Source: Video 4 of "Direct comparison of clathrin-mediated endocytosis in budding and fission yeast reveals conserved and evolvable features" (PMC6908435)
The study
The authors compare endocytic protein numbers and dynamics in the two yeasts, using live imaging, particle tracking, super-resolution microscopy and mutants. Part of it concerns two proteins that activate the Arp2/3 complex to nucleate actin at endocytic sites: WASp (Wsp1) and type I myosin (Myo1).

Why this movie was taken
It belongs to a test of the Arp2/3-activating part of each protein. These are living fission yeast (S. pombe) whose Myo1 lacks its C-terminal CA motif, which binds and activates Arp2/3. The truncated protein is tagged with GFP (spMyo1CA∆-GFP, green); Fim1-mCherry (fimbrin, an actin filament crosslinker; red) marks the endocytic actin network. Yellow is overlap. Single two-colour panel, widefield, equatorial plane of the cells, room temperature. The printed clock runs from 0 to 49 s over 137 frames (about 0.36 s per frame); the caption instead gives 222 ms between frames, so the exact timing is uncertain. No scale bar is visible.

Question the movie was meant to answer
How do the truncated myosin and the actin marker behave at endocytic sites over time, including any movement of patches relative to the cell edge?

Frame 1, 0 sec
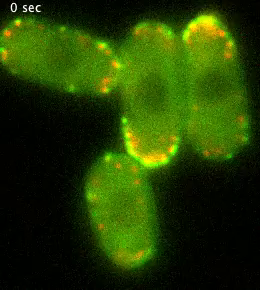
These fission yeast take up membrane through clathrin-coated pits, and actin must bend each pit inward against high turgor pressure. From other work, Wsp1, Dip1 and Myo1 can each control Arp2/3 at these sites: Dip1 makes the seed filaments, and Wsp1 helps start the network and then branches it (PMC7707826). Fimbrin crosslinks the filaments into a network stiff enough to push. Myo1 stays on the plasma membrane at the base of the pit, while the actin coat moves inward with the vesicle. Here Myo1 keeps its motor and membrane-binding regions but lacks the CA motif, so the movie tests whether the other activators can assemble actin and internalise patches without Myo1's help.

The truncated myosin still reaches the cortex, so CA is not needed for its recruitment, although much of it is diffuse in the cytoplasm and dimmer over the nuclei. Fim1 patches form too, so actin networks assemble. Both proteins crowd at the cell tips, most heavily at one end of two cells, probably the faster-growing end. Where patches can be resolved, myosin lies at the cell edge with Fim1 just inside it. One site on a cell's flank carries bright myosin with little Fim1, perhaps before actin assembles. Some Fim1 spots lack myosin and may be internalised or simply at a different focal depth; only their movement can tell.

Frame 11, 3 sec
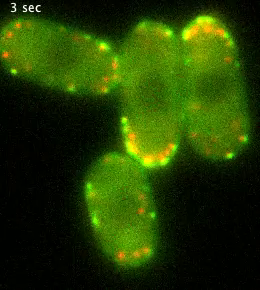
Individual endocytic sites now show an order: truncated Myo1 arrives first, Fim1 follows, and Myo1 then leaves while actin remains. The myosin spot on the middle cell's flank, empty of Fim1 at the start, is beginning to gain it, as is one near the less active end of the right-hand cell. This supports the earlier guess that such sites were waiting for actin. New myosin spots also appear on both flanks of the lower cell, so recruitment without CA continues.

At the left cell's outer end, two sites that carried both proteins now show mostly Fim1, so the actin network outlasts the myosin there. Wsp1 probably supplies much of this nucleation, though the movie does not show Wsp1.

Inward movement is still unproven. A Fim1 spot appears well inside the lower cell's edge, but no path from the cortex is visible; it may have drifted into focus. The crowded tips remain loaded, with sites too close together to follow singly.

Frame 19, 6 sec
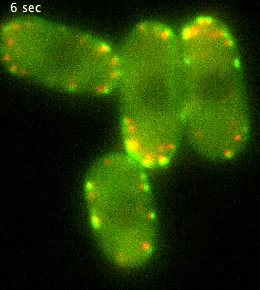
Endocytic sites are finishing their cycle, and several now move inward as their truncated Myo1 fades. The clearest is the middle cell's flank site near the active tip that began with bright myosin and little Fim1: its Fim1 strengthens, then steps off the edge while the myosin dims. Two sites on the left cell's underside, one of them near its outer end, do the same, and so does the flank site at the right-hand cell's less active end, whose Fim1 moves quickly once most of the myosin has gone. Each patch travels about 4–7% of a cell width, perhaps 0.15–0.25 µm if these cells have the usual diameter. The actin probably carries its vesicle inward while myosin leaves the membrane, so losing CA does not block displacement. The right-hand site's neighbour keeps over half its myosin and shifts less.

Myosin-first order is repeated elsewhere. Sites on the lower cell's flanks gain Fim1, as does the inactive tip of the middle cell. On the right-hand cell's outer flank, myosin builds up over about two seconds without clear Fim1, while the facing-flank spot also still lacks it, so Myo1 alone is not enough for detectable actin.

At the lower cell's far end, one Fim1 patch dims near the tip, consistent with network disassembly, while its neighbour stays bright.

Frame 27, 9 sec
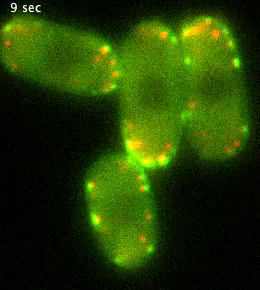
Inward displacement without Myo1's CA motif continues, most visibly in the lower cell. Near this cell's far end, a bright Fim1 patch follows a traceable path deeper and farther along the cell, while truncated Myo1 builds up at the edge behind it. That myosin probably marks a new site, though the old pit's base is not excluded. On the same flank nearer mid-cell, another patch loses most of its myosin and moves a short way inward. The second site at the right-hand cell's less active end does likewise, and the displaced patches on the left cell's underside fade.

Released patches do not keep going straight in: at the right-hand cell's less active end, the flank patch that had moved off the edge now slides parallel to it, perhaps because a free vesicle can drift sideways.

On that cell's outer flank, the waiting myosin spot finally gains Fim1, but the facing-flank spot still has none, so the lag before actin varies, perhaps with the activity of Wsp1 or Dip1. Several Fim1 patches fade at the left cell's outer end, consistent with disassembly or loss of focus.

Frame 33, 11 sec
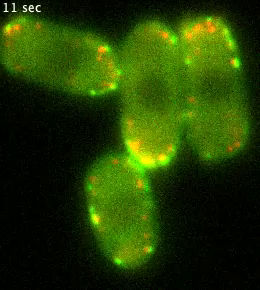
Two sites that had waited for actin now progress, while two others complete an inward move. On the right-hand cell's outer flank, Fim1 strengthens and comes to lie just inside the edge, while truncated Myo1 stays at the membrane. Actin probably carries the coat inward or grows inward from the pit; Fim1 alone cannot distinguish these. The facing-flank spot dims in myosin and gains only weak Fim1, so its long lag ends in a small network.

On the lower cell's mid-flank, facing away from the left cell, the Fim1 patch that had lost its myosin steps clearly deeper, and at the right-hand cell's less active end the tip site's Fim1 also goes deeper with little myosin left. Both continue the order of myosin loss, then displacement.

At the lower cell's far end, the myosin at the edge now gains its own Fim1 while the earlier inward patch fades, supporting the idea that this was a new site. On the opposite flank, the site nearer the middle cell loses most of its myosin, leaving dim Fim1, but its neighbour keeps both proteins, so lifetimes vary.

The right-hand cell's sliding patch dims without moving deeper. New myosin on the left cell's flank shows that recruitment continues.

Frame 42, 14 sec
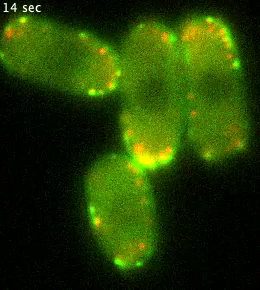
Two more endocytic sites run through actin assembly, myosin loss and inward movement, adding to the evidence that Myo1's CA motif is not essential for displacement. On the right-hand cell's flank facing the middle cell, toward its less active end, a weak mixed site gains Fim1 as truncated Myo1 fades, then moves inward, mostly late in the interval. At the lower cell's far end, the newer site also loses its myosin while its Fim1 moves off the edge. Wsp1-driven nucleation probably powers both.

On the right-hand cell's outer flank, the Fim1 patch moves deeper and then lies off to one side, well separated from the persistent myosin. A second Fim1 patch appears at that myosin, so the first has left and a new network is probably forming at the same place. At the left cell's inner end, one site loses myosin while its Fim1 barely shifts.

The left cell's newer flank myosin spot gains Fim1. Myosin strengthens at the lower cell's far tip, including a new Fim1-poor spot, so initiation continues.

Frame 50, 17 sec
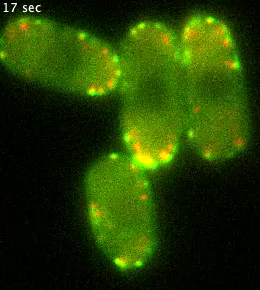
Fim1 moves inward clearly at the left cell's outer end. A cortical site carrying both proteins loses its truncated Myo1, and its Fim1 patch then moves away from the edge, mostly in the last second, while the older Fim1 patch nearby fades or merges with it. The myosin-then-movement order fits a vesicle leaving the membrane under force from probably Wsp1-driven actin, without the CA motif. At the middle cell's inactive tip, another site follows the same order: its myosin leaves and its dimming Fim1 shifts a short way inward.

Progress still differs between sites. On the right-hand cell's inner flank, one internalised patch fades and the other creeps only slightly deeper.

On that cell's outer flank, the displaced Fim1 patch dims without a clear return, while the second Fim1 network at the persistent myosin strengthens. One myosin spot therefore probably supports two rounds of actin, or hides two sites too close to resolve.

Myosin spots at the lower cell's far tip and on the left cell's flank gain Fim1, and new myosin spots form at the middle cell's inactive tip and on the right-hand cell's inner flank.

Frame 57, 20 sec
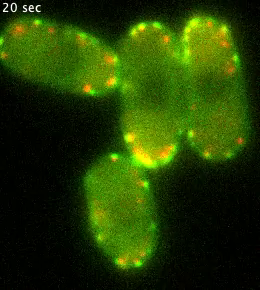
Truncated Myo1 stays at the cortex while Fim1 parts from it at the left cell's inner end. On the underside, a patch that overlapped its myosin slides mostly back along the cell and only slightly inward, leaving myosin at the edge. This could be a coat drifting off the pit base, but sideways motion dominates, so it is weak evidence of internalisation. Nearby, a persistent myosin spot gains a strong Fim1 patch just inside it, while an older, myosin-poor patch fades. Another Fim1 patch there brightens as its neighbours disappear, so patches may merge or simply turn over.

On the right-hand cell's outer flank, the long-lived site appears to lose its myosin at last; its dimming Fim1 shifts modestly inward, and myosin gathers farther along the edge. The inner-flank Fim1 patch does not go deeper but fades slightly closer to the edge, so movement remains inconsistent between sites.

Actin follows myosin again at both ends of the lower cell and at the left cell's outer end. New myosin on the lower cell's flanks keeps initiation going.

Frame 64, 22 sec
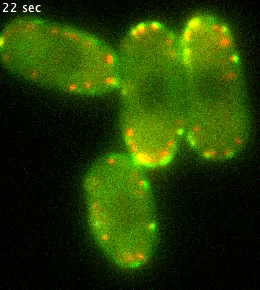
Actin keeps pulling away from the membrane as truncated Myo1 leaves, now at two sites in the lower cell and one in the left cell. At the lower cell's end touching the middle cell, a mixed site loses its myosin and its Fim1 moves a short way inward. On the flank nearer the far tip, Fim1 replaces most of the myosin and also lies deeper. At the left cell's outer end, the site that had just gained Fim1 loses its myosin and steps off the edge. These are short steps, but all follow the myosin-loss order, so nucleation without Myo1's CA motif, probably by Wsp1, still supports displacement.

At the left cell's inner end, the Fim1 patch on the underside stretches and resolves into two: one travels along the edge, while the other lies just inside the fading myosin. A second network may have formed as the first slid away. At the middle cell's active end, Fim1 likewise separates mostly along the edge.

Actin joins waiting myosin on the right-hand cell's outer flank and less active tip. Myosin strengthens on the middle cell's flank near its active tip.

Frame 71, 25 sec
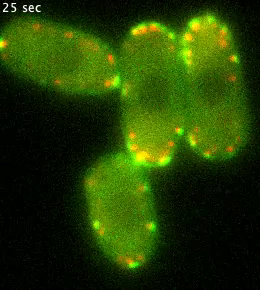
Truncated Myo1 again arrives first and actin follows at several sites. On the middle cell's flank near its active tip, Fim1 builds steadily at the myosin spot, roughly doubling, and comes to lie just inside it. Myosin on the lower cell's flank beside the far tip, on the right-hand cell's outer flank and at the left cell's outer end also gains Fim1, so networks keep forming without the CA motif, probably through Wsp1.

Inward steps continue as well. At the right-hand cell's less active end, a site loses much of its myosin while its Fim1 moves a short way in, and on the lower cell's flank facing away from the left cell Fim1 steps inside myosin that is still bright.

At the left cell's inner end, myosin builds up at the edge while the adjacent Fim1 patch shifts slightly inward, then partly back. The strengthening myosin probably marks a new site beside an older network, so this is weak evidence of internalisation.

The Fim1 patch on that cell's underside is more mobile, travelling mainly along the cortex without visible myosin; it may be a released vesicle. On the lower cell's opposite flank, Fim1 even drifts along the edge toward brightening myosin, another reminder that patch motion is not always inward.

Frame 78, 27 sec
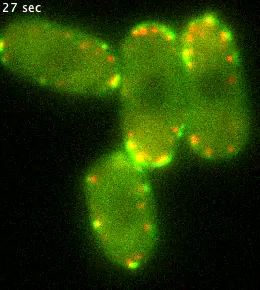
Fim1 moves inward at several resolvable sites, with truncated Myo1 either staying or leaving. On the middle cell's flank near its active tip, the actin patch that formed a moment ago steps off the edge while its myosin remains at the membrane, as expected for a coat leaving the pit base. On the right-hand cell's outer flank and the lower cell's flank nearer the far tip, Fim1 shifts inward as most of the myosin fades. These short steps add to the evidence that nucleation without Myo1's CA motif, probably Wsp1-driven, can move actin patches.

At the right-hand cell's less active end, one site loses myosin as Fim1 brightens but barely moves.

On the lower cell's opposite flank, the Fim1 patch I described drifting toward myosin instead travels away along the edge and fades, while the myosin gains its own Fim1: two sites, not one.

At the left cell's inner end, Fim1 now overlaps the strong myosin, and new myosin appears on the nearby flank.

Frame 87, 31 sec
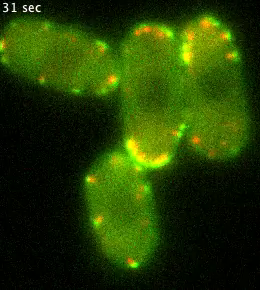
Actin is again separating from truncated Myo1 that stays at the membrane. On the lower cell's flank nearer the far tip, a mixed site resolves into myosin at the edge and Fim1 displaced inward and along the cell. At the left cell's inner end, the strong site loses much of its myosin, while its Fim1 strengthens and shifts only slightly inward.

At the right-hand cell's less active end, a myosin-poor Fim1 patch slides along the tip toward its neighbour, then turns deeper in the last second. It is probably a released vesicle, so displacement can follow sideways drift.

On the middle cell's flank near its active tip, the displaced Fim1 patch stays at about the depth it had reached and dims until it is nearly gone, as an internalised patch would when its actin disassembles. The myosin left at the edge now forms two spots, each with only weak Fim1 of its own.

Initiation continues. Two waiting myosin spots on the left cell's flanks gain Fim1, most clearly in the last second, and new myosin appears on its underside.

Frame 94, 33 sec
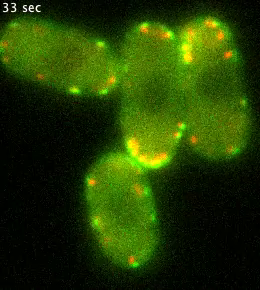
Actin leaves the cortex at two neighbouring sites on the right-hand cell's outer flank, near its active tip. In both, Fim1 steps inward gradually as truncated Myo1 fades behind it. The nearer-tip site moves more clearly, and the repeated myosin-loss order again supports displacement without the CA motif, probably on Wsp1-made actin.

The two myosin spots on the middle cell's flank now prove to be separate sites. The older Fim1 patch fades first, then each myosin spot gains its own Fim1 just inside it about a second later. Myosin on the left cell's underside also gains Fim1.

Not all networks travel. On the left cell's upper flank near its inner end, Fim1 fades while myosin stays, perhaps actin disassembly or a new site replacing the old one. At the right-hand cell's less active end, the patch beside the middle cell drifts slightly back toward the edge.

New myosin spots on the lower and right-hand cells' flanks keep initiation going.

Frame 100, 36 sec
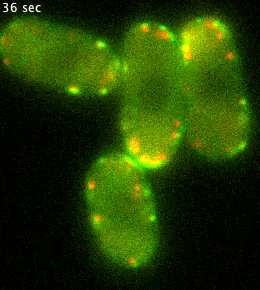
Two neighbouring endocytic sites now part from the membrane together. On the middle cell's flank near its active tip, both Fim1 patches first sit just inside their truncated Myo1, then step inward. Myosin stays at the edge during the start of this movement, then largely fades, most completely at the site farther from the tip, which moves more. This pair strengthens the case that actin nucleated without the CA motif, probably by Wsp1, can displace patches, though the steps are short. On the right-hand cell's outer flank, the site nearer the active tip also goes deeper.

Displacement does not always continue. Its neighbour on that flank loses its remaining myosin but goes no deeper and drifts slightly back toward the edge. At the same cell's less active end, the patch beside the middle cell dims while sliding along the edge toward the tip, and on the lower cell's flank Fim1 slides similarly after losing its myosin.

Actin joins waiting myosin on the right-hand cell's mid-flank and strengthens on the lower cell's flank. On the left cell's upper flank, weak Fim1 overlapping the bright myosin begins to strengthen.

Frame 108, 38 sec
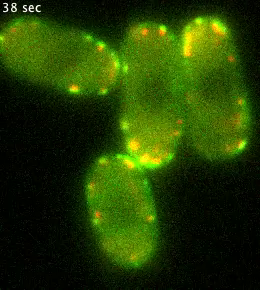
Actin keeps building on the truncated Myo1 of the left cell's upper flank. Its Fim1 strengthens and comes to lie on the inner side while the myosin stays at the membrane. The site on the lower cell's flank facing away from the left cell does the same more slowly. The lags before this build-up again suggest that something besides Myo1 sets when actin nucleates. Dip1 is a likely part of it, because fission yeast without Dip1 start patches about four times less often (PMC7707826), and Wsp1 contributes too.

Two tips show Fim1 leaving. At the middle cell's inactive tip, a site loses its myosin and its Fim1 shifts inward, mostly at the end. At the lower cell's far tip, a mixed patch moves inward as both proteins dim. On the middle cell's flank near the active tip, the paired patches dim while staying off the edge, as expected if internalised networks are disassembling. On the lower cell's opposite flank, Fim1 parts from remaining myosin mainly along the edge.

New sites continue to form: myosin builds gradually on the middle cell's opposite flank near its active tip, still without clear Fim1, and another spot appears on the left cell's upper flank.

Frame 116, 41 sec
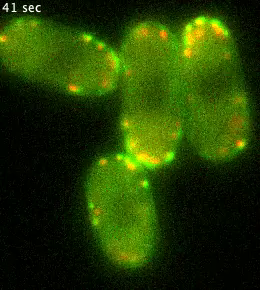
Two sites move clearly inward without Myo1's CA motif. On the left cell's underside near its inner end, a site already carrying both proteins loses its truncated Myo1 as its Fim1 moves steadily away from the edge. On the lower cell's flank facing away from the left cell, Fim1 moves inward as the myosin fades, then disperses. Each covers about 7–8% of a cell width, among the longest steps so far, and both fit a coat driven in by actin that Wsp1 probably nucleates. At the middle cell's inactive tip, another site loses its myosin while Fim1 steps slightly deeper.

Actin also reaches waiting myosin late on the middle cell's flank near its active tip. On the left cell's upper flank, Fim1 dims, then rebuilds closer to the edge at myosin that persists, probably as a new network.

On the middle cell's flank facing the left cell, long-waiting myosin fades before weak Fim1 appears just deeper and along the edge, so linking the two is uncertain. New myosin on the lower cell's flank quickly gains Fim1.

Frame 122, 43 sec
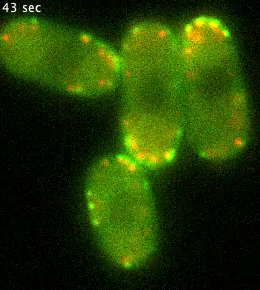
Several endocytic sites finish the same sequence together: truncated Myo1 leaves while Fim1 steps inward. At the left cell's outer end and at the lower cell's end near the middle cell, mixed sites become mostly Fim1 and move a short way off the edge. On the lower cell's flank facing away from the left cell, Fim1 strengthens as myosin fades, then moves inward and disperses. On the right-hand cell's outer flank near its less active end, myosin falls by half and the bright Fim1 patch begins to move in, mostly at the end. This repetition supports displacement driven by actin that Wsp1 probably nucleates, without Myo1's CA motif.

Movement still varies. On the left cell's underside, one mixed site loses much of its myosin and its Fim1 resolves into two dimmer patches along the edge, so splitting or a second network are both possible.

Actin joins myosin at the middle cell's active tip, and both proteins strengthen at the lower cell's far tip. Myosin spots brighten on the lower cell's opposite flank while the nearby Fim1 disperses, so recruitment continues.

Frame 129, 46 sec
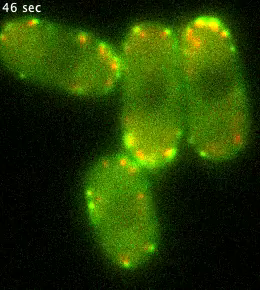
The system is mostly starting new rounds, with actin again building on the inner side of truncated Myo1. At the left cell's outer end, the waiting myosin spot gains strong Fim1. At the middle cell's inactive tip, the old Fim1 patch fades as myosin builds beside it, and Fim1 then reappears next to this myosin, probably as a second network. On the lower cell's flank near the far tip, a new site shows myosin at the edge and Fim1 just inside, too quickly to order them.

Older networks complete their displacement. On the right-hand cell's outer flank near its less active end, the Fim1 patch takes another inward step in the first second as the last myosin leaves, then dims at that depth. At the lower cell's end near the middle cell, Fim1 goes a further short way inward as myosin fades. Both again fit a vesicle moving off once its myosin has gone.

On the lower cell's flank on the left cell's side, two myosin spots strengthen with only weak Fim1, and a new one on the right-hand cell's outer flank also waits, so initiation still precedes most of the actin.

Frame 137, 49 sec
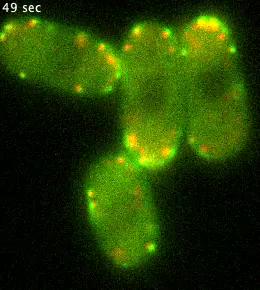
Actin again forms, loses its truncated Myo1 and moves inward. At the lower cell's far tip, Fim1 replaces the myosin while staying near the edge, then shifts inward and spreads into a dim patch in the last second. At the right-hand cell's less active end, a bright myosin spot gains Fim1, and as the myosin halves the Fim1 moves inward by about 7% of a cell width, one of the longer steps seen. The older Fim1 patch on its outer flank fades early, consistent with disassembly or loss of focus.

The two waiting myosin spots on the lower cell's flank strengthen their Fim1, one of them on its inner side, while new myosin appears at the left cell's outer end and on the right-hand cell's inner flank. On both flanks of the middle cell near its inactive tip, Fim1 appears without a clear myosin phase, so Myo1 there may be weak or the patches may have entered focus.

Across the movie, losing CA leaves recruitment, actin assembly and inward movement possible at many sites, probably through Wsp1. Without wild-type cells here, CA's contribution to speed or distance stays open.

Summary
Fission yeast internalise membrane against turgor by building Arp2/3-nucleated, fimbrin-crosslinked actin at clathrin pits. Here Myo1 lacks the CA motif that activates Arp2/3, yet it still reaches the cortex, and Fim1 networks still form throughout (0–49 s). Although some of the truncated Myo1 is diffuse in the cytoplasm, the cortical spots are bright and concentrated at the tips.

At many resolvable sites the order was myosin, then Fim1 on its inner side, then myosin loss as Fim1 moved inward. Examples include the middle cell's flank near its active tip (about 3–8 s), the left cell's outer end (about 14–17 s) and underside (about 38–41 s), and the right-hand cell's less active end (about 3–6 s and 47–49 s). Single steps covered about 4–8% of a cell width; other patches slid along the edge or faded nearly in place. Some spots waited for actin, such as one on the right-hand cell's outer flank (about 5–9 s). New sites formed to the end, so assembly and turnover continued. Wsp1 probably supplies most of the nucleation, with Dip1 seeding it, though neither was imaged.

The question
Largely answered for behaviour. Truncated Myo1 stays at the edge and usually precedes Fim1, by about a second in the typical paired track, and Fim1 assembles just inside it. Fim1 patches move inward from many sites, beginning at about 3–6 s, usually as the myosin leaves. So CA is not essential for recruitment, actin assembly or inward movement. Many steps are short, some are sideways, crowded tips cannot be resolved, and patches can leave focus. Fim1 marks actin rather than the vesicle.

This movie has no wild-type cells and its timing is uncertain. Against the authors' companion movies, about 60% of complete Fim1 tracks here end more than roughly 5% of a cell width from where they began, about 70% with full-length Myo1, and only about 15–25% in cells whose Wsp1 lacks CA. That fits Wsp1 as the main driver, but it counts sideways motion and rests on one movie per strain, so a modest effect of Myo1's CA on amount, speed or distance stays open.

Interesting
1. The delay between myosin and Fim1 varies from under a second to several seconds. Arrival or activation of Dip1 and Wsp1 may set it, rather than Myo1 abundance; in other work both affect how often patches start (PMC7707826). I am fairly sure of the variation, unsure of the cause. Imaging Dip1 and Wsp1 with Myo1 and Fim1, in wild-type and CA∆ cells, would test it.

2. Fim1 patches often slide along the cortex, sometimes after first moving inward. Released vesicles may be carried sideways, or force may be unbalanced around the pit; new neighbouring networks could mimic sliding. Moderate confidence. Fast three-dimensional tracking with a coat marker and wild-type controls would separate these.

3. Some cortex carries repeated rounds. On the right-hand cell's outer flank a second Fim1 network appears at the same myosin while the first is still visible farther in (about 12–17 s), and the same short stretch of the lower cell's flank carries sites at 0, 14, 25 and 38 s. Lingering lipids or adaptors may favour re-initiation. Low confidence, because few sites were followed. Longer movies could map sites against random placement, with early coat markers identifying true new pits.

